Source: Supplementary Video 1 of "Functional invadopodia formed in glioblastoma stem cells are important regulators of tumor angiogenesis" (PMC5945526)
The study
The authors culture glioblastoma stem cells (GSCs, line GSC-2, from an adult patient's tumour) and test how they attach to, invade and organise on extracellular matrix, including in assays used to model blood vessel formation in vitro.

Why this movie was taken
It is the live recording of a tube formation assay, which tests whether cells arrange into capillary-like networks on a gelled basement matrix (Matrigel, 3 mg/mL). Only GSCs are present, with no endothelial cells and no inhibitor described; the medium is without serum or VEGF. The cells carry GFP from a lentiviral vector (green), which marks the cells themselves and not a particular structure. Three panels show the same field: transmitted light (called phase contrast or bright field), GFP, and what appears to be their overlay. Imaging began 3 h after plating, on a spinning disk microscope with a 20× objective, one frame every 5 min for 23.5 h. No clock or scale bar is visible in the frames supplied.

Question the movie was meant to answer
How do GSCs behave and arrange themselves on the gelled matrix over about a day, and does their arrangement change?

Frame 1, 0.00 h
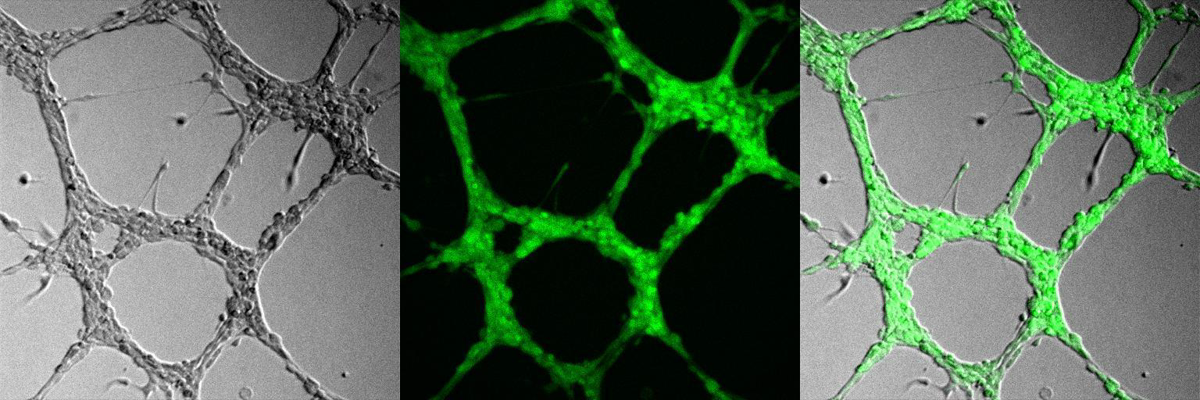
Glioblastoma stem cells from one patient's tumour sit here on gelled Matrigel, a basement-membrane extract rich in laminin and collagen IV, with no endothelial cells and no added serum or VEGF. In endothelial cells on such gels, integrins couple the matrix to contractile actomyosin. The cells pull on the soft gel, follow the resulting strain and their neighbours' processes, and gather into cords. Glioma cells probably use similar machinery, along with cell-cell adhesion, and the recording tests what arrangement they reach and whether it lasts.

By the first frame, 3 h after plating, the tumour cells have already built a network, so its assembly is not recorded. GFP-bearing cells are packed into multicellular cords that meet at thick nodes and enclose nearly cell-free gaps. In the nodes many cells remain rounded and piled together, whereas narrower cords look smoother and stretched, as if bearing load. The concave borders of the gaps also suggest cords under tension, though force is not measured. A few cells extend long, fine processes into the gaps, one reaching nearly across the largest, perhaps probing the matrix or remaining from earlier contacts. The pattern resembles a capillary plexus, but nothing here shows a lumen or endothelial identity.

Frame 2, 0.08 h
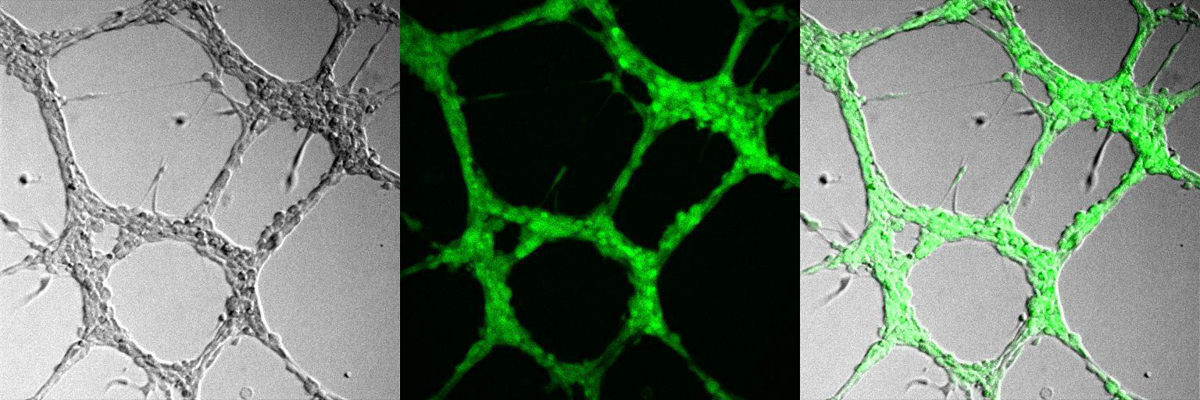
Over these five minutes the tumour cells hold the network as it was. Every cord, node and gap keeps its connections, and the strand spanning the largest gap neither clearly extends nor withdraws. Within the cords, the rounded cells at the nodes show at most slight shifts in outline, too small to count as migration or rearrangement. The clearest movement is by a single cell: the body held out in the largest gap on two thin legs slips back toward the lower cord by roughly a third of a cell diameter.

The lack of sudden recoil or breakage fits cords whose pull is balanced at the nodes and by attachment to the gel, although a slack network would also look still over so short a time. Cultured glioma cells typically crawl at roughly tens of micrometres per hour, so five minutes allows only a few micrometres of movement, and the slipping cell moves about that far. This interval therefore gives a baseline and cannot tell whether the network is stable or slowly remodelling.

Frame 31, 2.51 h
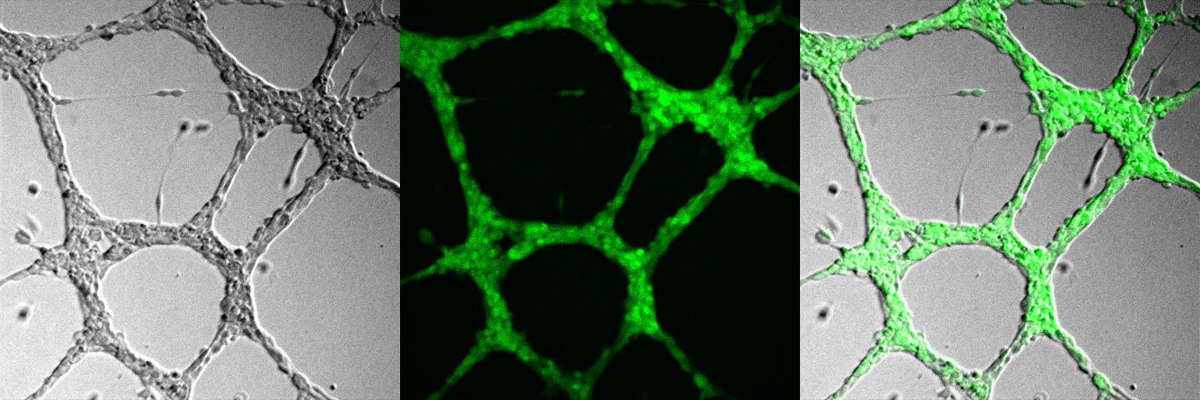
The tumour cells are now remodelling the network while keeping its main layout. Cells compact into the cords: the bulging cluster on the cord beside the large node gradually flattens and elongates along the cord axis, and several cords become slimmer and smoother. The small hole at the edge of that node shrinks steadily and is nearly gone by 2.51 h, and another small gap, in the lower node, also narrows. The large gaps persist. This fits actomyosin pulling along the cords while cell-cell adhesion draws neighbours together, favouring loss of the smallest loops first, although cells crawling into the cords could contribute.

Single cells also use the fine processes. Two cells leave the node one after the other from about 0.5 h and move out in file along the strand across the largest gap, until they nearly touch. The cell on two legs slides back, rounds up and sinks into the lower cord by about 2 h. As it does so, another cell climbs out of that cord on the neighbouring process, heading for an out-of-focus cell, while a second out-of-focus cell leaves the node's edge and approaches the first. Strands therefore serve as tracks in both directions, joining or leaving the cords, more than as passive remnants.

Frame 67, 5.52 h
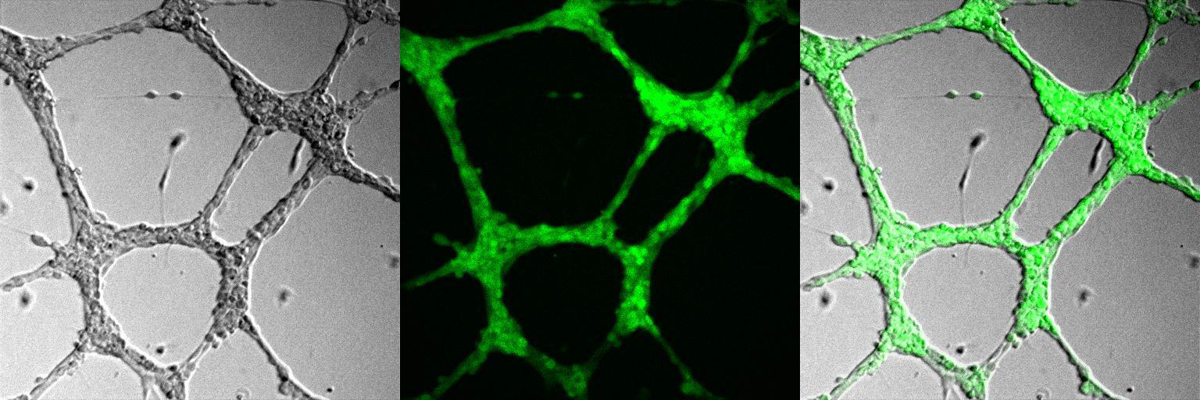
The tumour cells continue to tighten the network without breaking its main connections. The small gap in the lower-left node closes by about 3.5 h, and the adjoining cord becomes slimmer and smoother. At the large node, loosely held edge cells draw into a compact mass, while several attached cords thin. Its stronger GFP signal probably reflects thicker packing of cells more than new GFP. Contractility and cell-cell adhesion would together favour such compaction, with cells possibly crawling from cords into nodes.

Isolated cells remain mobile. In the upper-right gap, two spindle-shaped cells on one strand move up together; the leading process of the lower one reaches the neighbouring cord at about 4.5 h and both have joined it by 5.5 h, so recruitment also adds cells to the cords. The two out-of-focus cells meet by about 4 h, and the cell that climbed out of the lower cord keeps moving towards them, so stray cells gather with one another as well as with the network. On the long strand, the two cells that came from the node stay close and then move slightly apart.

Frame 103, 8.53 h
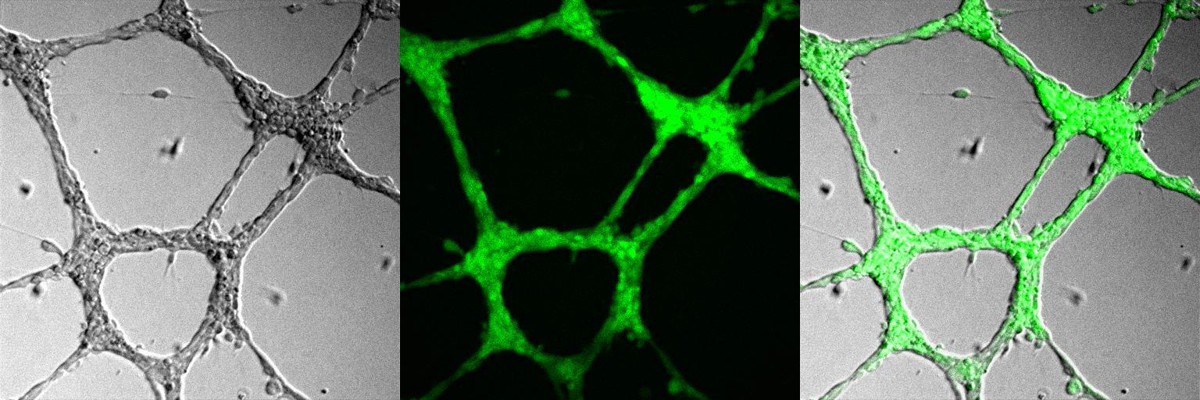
The tumour cells keep the same network and go on tightening it slowly. The paired cords below the large node thin and draw closer, and the elongated gap between them narrows. The lower ring loses its pointed corner and becomes rounder and slightly smaller. Such rounding is expected if tension evens out around a loop, though cells crawling along the cords could also fill the corner.

Cells also test new connections. Between about 6.5 and 8 h one cell leans out of the left of the paired cords, bridges the lower end of the elongated gap as a small side loop, then releases its first cord and is taken up by the other. Elsewhere, a cell that first sends a fine process from the cord into the lower ring thickens its base from about 7.5 h.

The climbing cell reaches its out-of-focus partners and no longer shows a clear link to the cord. On the long strand, the two cells close up until they look like one compact profile. In the uppermost gap, another strand cell rounds up near 8 h and appears as two adjoining bodies by 8.5 h, probably a division, though no nuclear marker confirms it.

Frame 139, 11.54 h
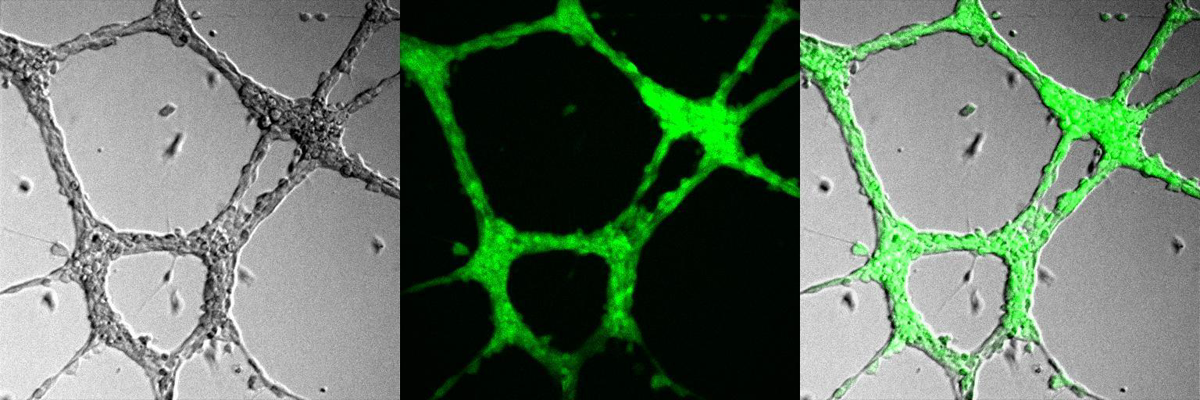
The tumour cells now merge two neighbouring cords. Until about 10 h the paired cords below the large node stay separate, with only small cell bulges in the corner where they meet, but they keep drawing together: the gap between them is by then only about half as wide as at the start. From about 10.5 h, and most clearly between 11 and 11.5 h, cells bridge that corner and fill it, so the elongated gap closes from its lower end, losing about 30% of its length and more than half its area over the interval. This zipper-like closure suggests that cell-cell adhesion, with contractility pulling the cords together, advances the junction; cells crawling in from either cord could contribute.

Single cells change their attachments too. In the lower ring, the cell that had extended a short process moves its body into the gap, trailing a thin link to the upper cord, while an out-of-focus cell from the ring's lower corner stretches up towards it. On the long strand, processes shorten towards the paired cells as the strand disappears between about 9 and 10 h, leaving a compact, two-lobed profile that shifts as if unattached, so tracks can be lost. The ring again has a pointed lower corner, so its earlier rounding was not lasting.

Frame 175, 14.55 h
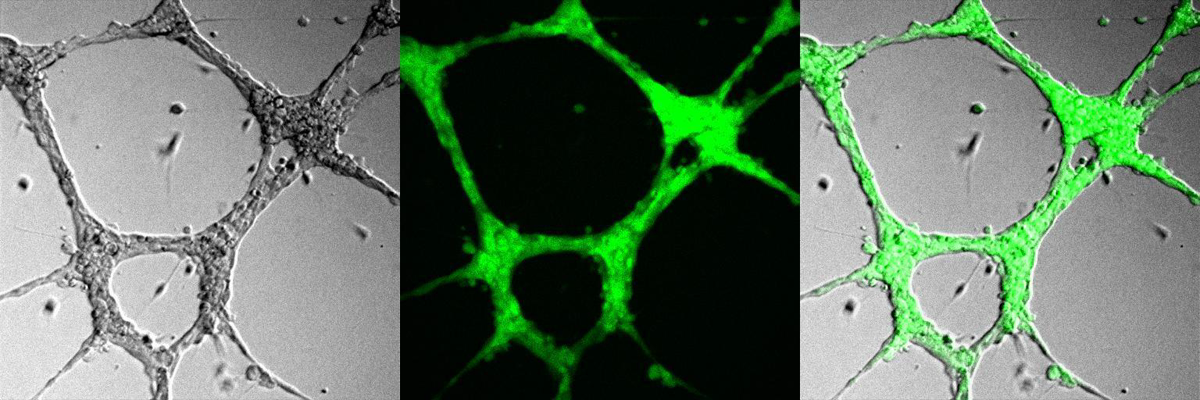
The tumour cells complete most of the merger, turning the paired cords below the large node into one thick cord. Cells bridge the elongated gap quickly until about 13 h, leaving a pocket beside the node and a tiny hole within the new cord. The hole seals by about 14 h; the pocket goes on shrinking, to about half its area by 14.5 h, but its end advances more slowly than before. The merged cord then narrows and its cells look more aligned along it, so fusion is followed by compaction. Adhesion probably joins the cords and contractility tightens them; the slower advance may mean that the diverging cords at the node are harder to draw together.

The lower ring again becomes smaller and rounder, and the upper-left cord thins. Inside the ring, the out-of-focus cell meets the tethered cell at about 12.5-13 h, then moves on to the opposite wall, so contact between two cells need not hold them together. More small, rounded cells protrude from cord margins, perhaps squeezed out, loosening their adhesion, dividing or dying; GFP cannot tell these apart. The profile left when the long strand disappeared rounds up by about 12.5 h and stays nearly in place, consistent with lost traction.

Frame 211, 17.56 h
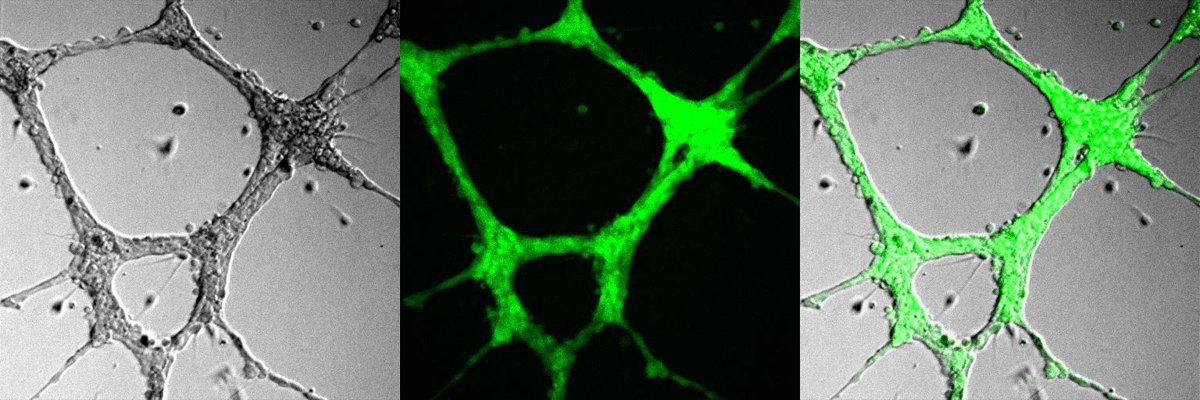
The tumour cells keep pulling material toward the large node, and the network coarsens without losing a main connection. The pocket left by the cord merger shrinks slowly to a narrow slit, with a few small rounded cells inside it, so its end advances much more slowly than in the earlier zippering. On the cord leaving the node at its lower right, the thick cellular part shortens toward the node, leaving a thin distal strand by 17.5 h. Cells are probably crawling or being drawn inward along it, and the strand that remains may be the next link to fail.

From about 15 h a dim web of cells fills the corner between the two upper-right cords, perhaps the start of another merger, but the lower of the two also thins to a ribbon and may simply be emptying. From about 15 h, too, a fine, slightly curved process appears on the node's outer side, and by 17.5 h its base is thicker and darker. A retraction fibre could look like this at first, but the thickening fits a new protrusion better.

The lower ring contracts and again becomes pointed below, where cells gather into a thicker junction. The cell inside it remains tethered to the cord.

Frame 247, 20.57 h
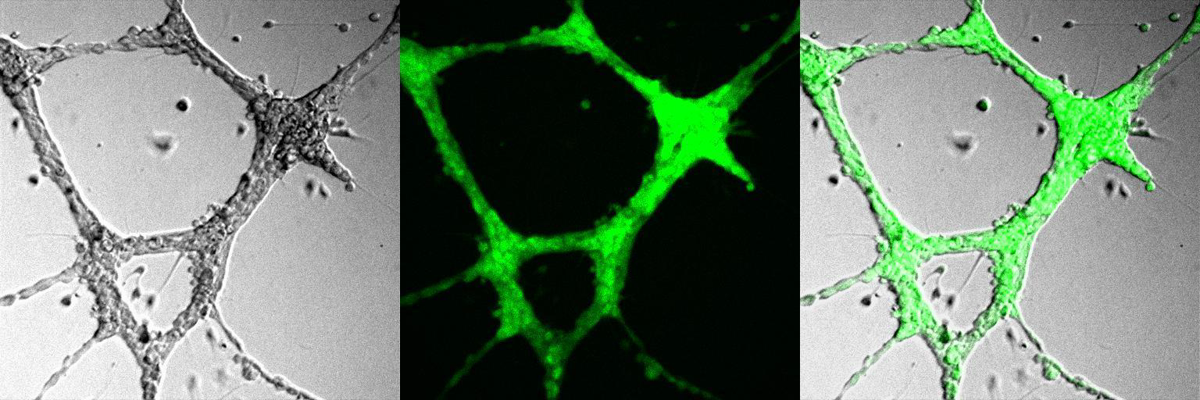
The tumour cells now empty two of the large node's arms. On the cord leaving it at its lower right, flagged earlier as the next to fail, the thin strand withdraws between about 18.7 and 19.6 h. A rounded cell enters along it from beyond the field and travels inward at about six cell diameters per hour, trailing a tapered thread, until it meets the end of the thick part. What remains is a stump with that cell at its tip and a very fine straight fibre along the old path. So rapid a withdrawal suggests that the far end, out of view, had let go and the strand was recoiling. The stump then shortens far more slowly, as contraction or inward crawling would produce.

The lower of the two upper-right cords also thins to a thread by about 18.5 h, as its last elongated cell moves outward, away from the node. Cells thicken the upper cord and the corner between them, but the thread stays separate, so this is mainly loss of a cord and not fusion. The slit beside the node narrows early, then persists.

Below the ring, the lower-right strand thins near its attachment while cells sit farther out along it, so this link may be weakening too. More rounded cells line the merged cord, and two more elongated cells leave the walls of the ring and meet inside it. Cells also leave the node: on its outer side a cell body thickens the base of the earlier process, and from about 19.5 h a fine process rises from its upper side.

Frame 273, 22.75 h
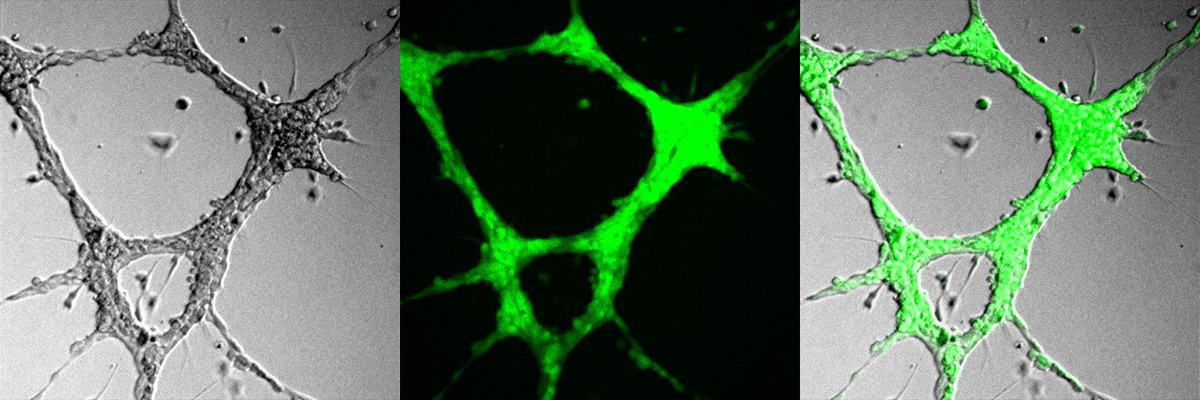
The tumour cells keep shortening the network's free and outer arms while its main loops hold. The stump of the emptied cord draws further toward the large node and takes in the rounded cell at its tip, ending in a fine process along the old path, so its inward movement continues slowly, as sustained contraction or crawling would produce. On the two lower-left branches, cells gather nearer the ring and leave thinner outer strands, probably the same inward draining. The upper-left cord, which closes the largest loop, also thins to little more than a single file as cells collect at its upper node, so that loop may be the next to open.

The lower-right strand now looks less threatened at the ring than I suggested: its cells lie closer to the attachment, leaving the outer part thinner. The slit in the node persists with little change.

Many rounded cells along the merged cord flatten against it or disappear into its margin by 22.5 h, although those on the ring side remain, which argues against wholesale shedding or death; individual fates are unclear. Meanwhile the slender process on the node's upper side curves and lengthens, and from about 22 h its base thickens into a spindle as a cell moves into it, so cells still probe outward. In the ring, elongated cells now stretch straight processes across the gap.

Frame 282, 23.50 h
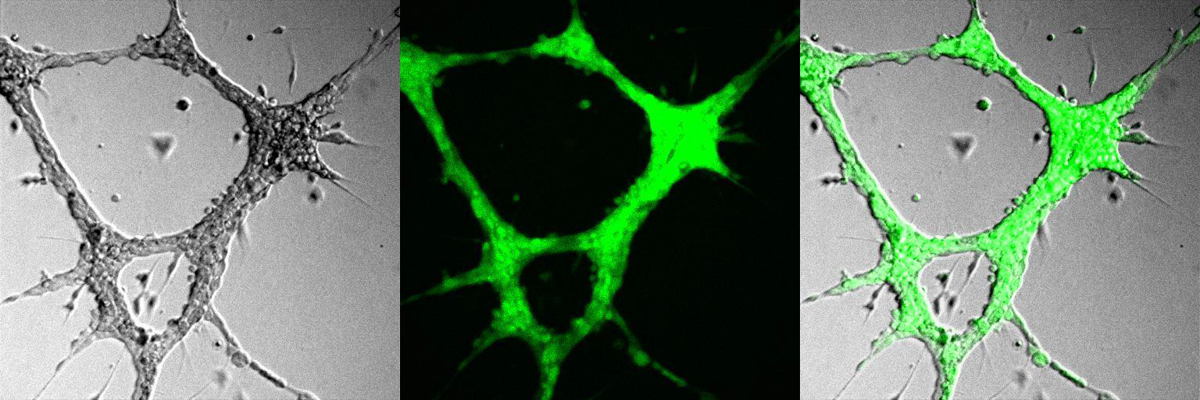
The tumour cells keep tightening the network's free ends to the end of the recording, while its two main loops stay closed. The emptied cord's stump becomes shorter and more pointed, leaving fine distal processes, as expected if cells keep crawling or being drawn into the node. The slit there barely changes.

Individual cells can still leave. The slender cell above the node moves its spindle-shaped body outward, clear of the node's edge, resembling migration behind a leading process. From about 23.25 h, a small, rounded GFP-bearing body appears beside the left end of the cord between the loops, then moves into the large gap within minutes. This fast displacement suggests a loosened cell or fragment drifting, so limited shedding probably does occur. The large rounded body on the lower-right strand has been there for most of the recording, too long for a cell rounded up in division; it may be a poorly attached cell or a small cluster.

Across the day, then, these GSCs did not hold a fixed pattern: small gaps closed, two cords merged, and two others emptied to fine threads, leaving a coarser network without demonstrated lumens.

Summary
Glioblastoma stem cells on gelled Matrigel form cords that probably combine cell-cell adhesion, matrix attachment and actomyosin pulling, plus crawling; the movie measures none of these, but in other work a ROCK inhibitor suppressed such networks in glioblastoma cells (PMC8508824). The cells had built a network of cords, nodes and gaps before 0 h (3 h after plating). They then coarsened it. Small gaps closed by about 2.5–3.5 h, cords smoothed and thinned, and cells packed into the large node. The paired cords below that node drew together, halving the gap's width by 10 h, then zipped together from about 10.5 h; they were largely one thick cord by 14 h, leaving a slowly narrowing pocket. Two other arms of the node emptied: the lower of the upper-right cords thinned to a thread by about 18.5 h, and the lower-right cord's strand withdrew at about 18.7–19.6 h, after which its stump shortened slowly. The ring lost about 60% of its open area, and outer arms thinned as cells gathered inward. Single cells moved along strands, joined or left cords, and entered the ring. Two main loops remained at 23.5 h, the larger closed above by a cord only about one cell wide.

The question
The movie answers this partly. It clearly shows that GSCs without added endothelial cells occupy a capillary-like network (0.00 h), and that this arrangement changes. The frames at 5.52 and 11.54 h show tightening and cord merger; 20.57 h shows a thick merged cord and two arms reduced to threads; 23.50 h shows fewer, heavier connections with the main loops intact. Tubes of human umbilical vein endothelial cells on Matrigel are reported to become unstable and disintegrate after 24 h (PMC9600603); this network still stands 26.5 h after plating, though thinning in places. It does not show how the network first formed, because imaging began afterwards. Nor does it show lumens, endothelial identity or whether the network would later collapse. It covers one field, without an inhibitor or comparison cells, so it cannot establish mechanism or how typical this is.

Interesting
1. Neighbouring cords approached for hours, then merged from their junction, quickly at first and more slowly once only a pocket beside the node remained; a slit was still open at the end. Adhesion may advance the junction until cord tension or angle resists. The pattern is clear, the cause uncertain. Blocking N-cadherin or myosin II, or laser-cutting one cord, would separate adhesion from tension.

2. The lower-right cord's cells shortened toward the node before its thin strand withdrew, carrying a rounded cell inward several times faster than the stump later shortened. Cords may fail when inward movement outpaces resupply or weakens distal attachment. I am fairly confident of the sequence, less of the cause, since the far end lay out of view. Sparse nuclear labelling with traction-force imaging would distinguish crawling from recoil and bulk contraction.

3. A fine strand across the largest gap carried two cells out from the node in file, then disappeared between about 9 and 10 h; the profile they left rounded by 12.5 h. It may be a cell process or aligned matrix that provides traction. Confidence is moderate for guidance, low for composition. Membrane and actin reporters, labelled laminin, and cutting the strand would test this.

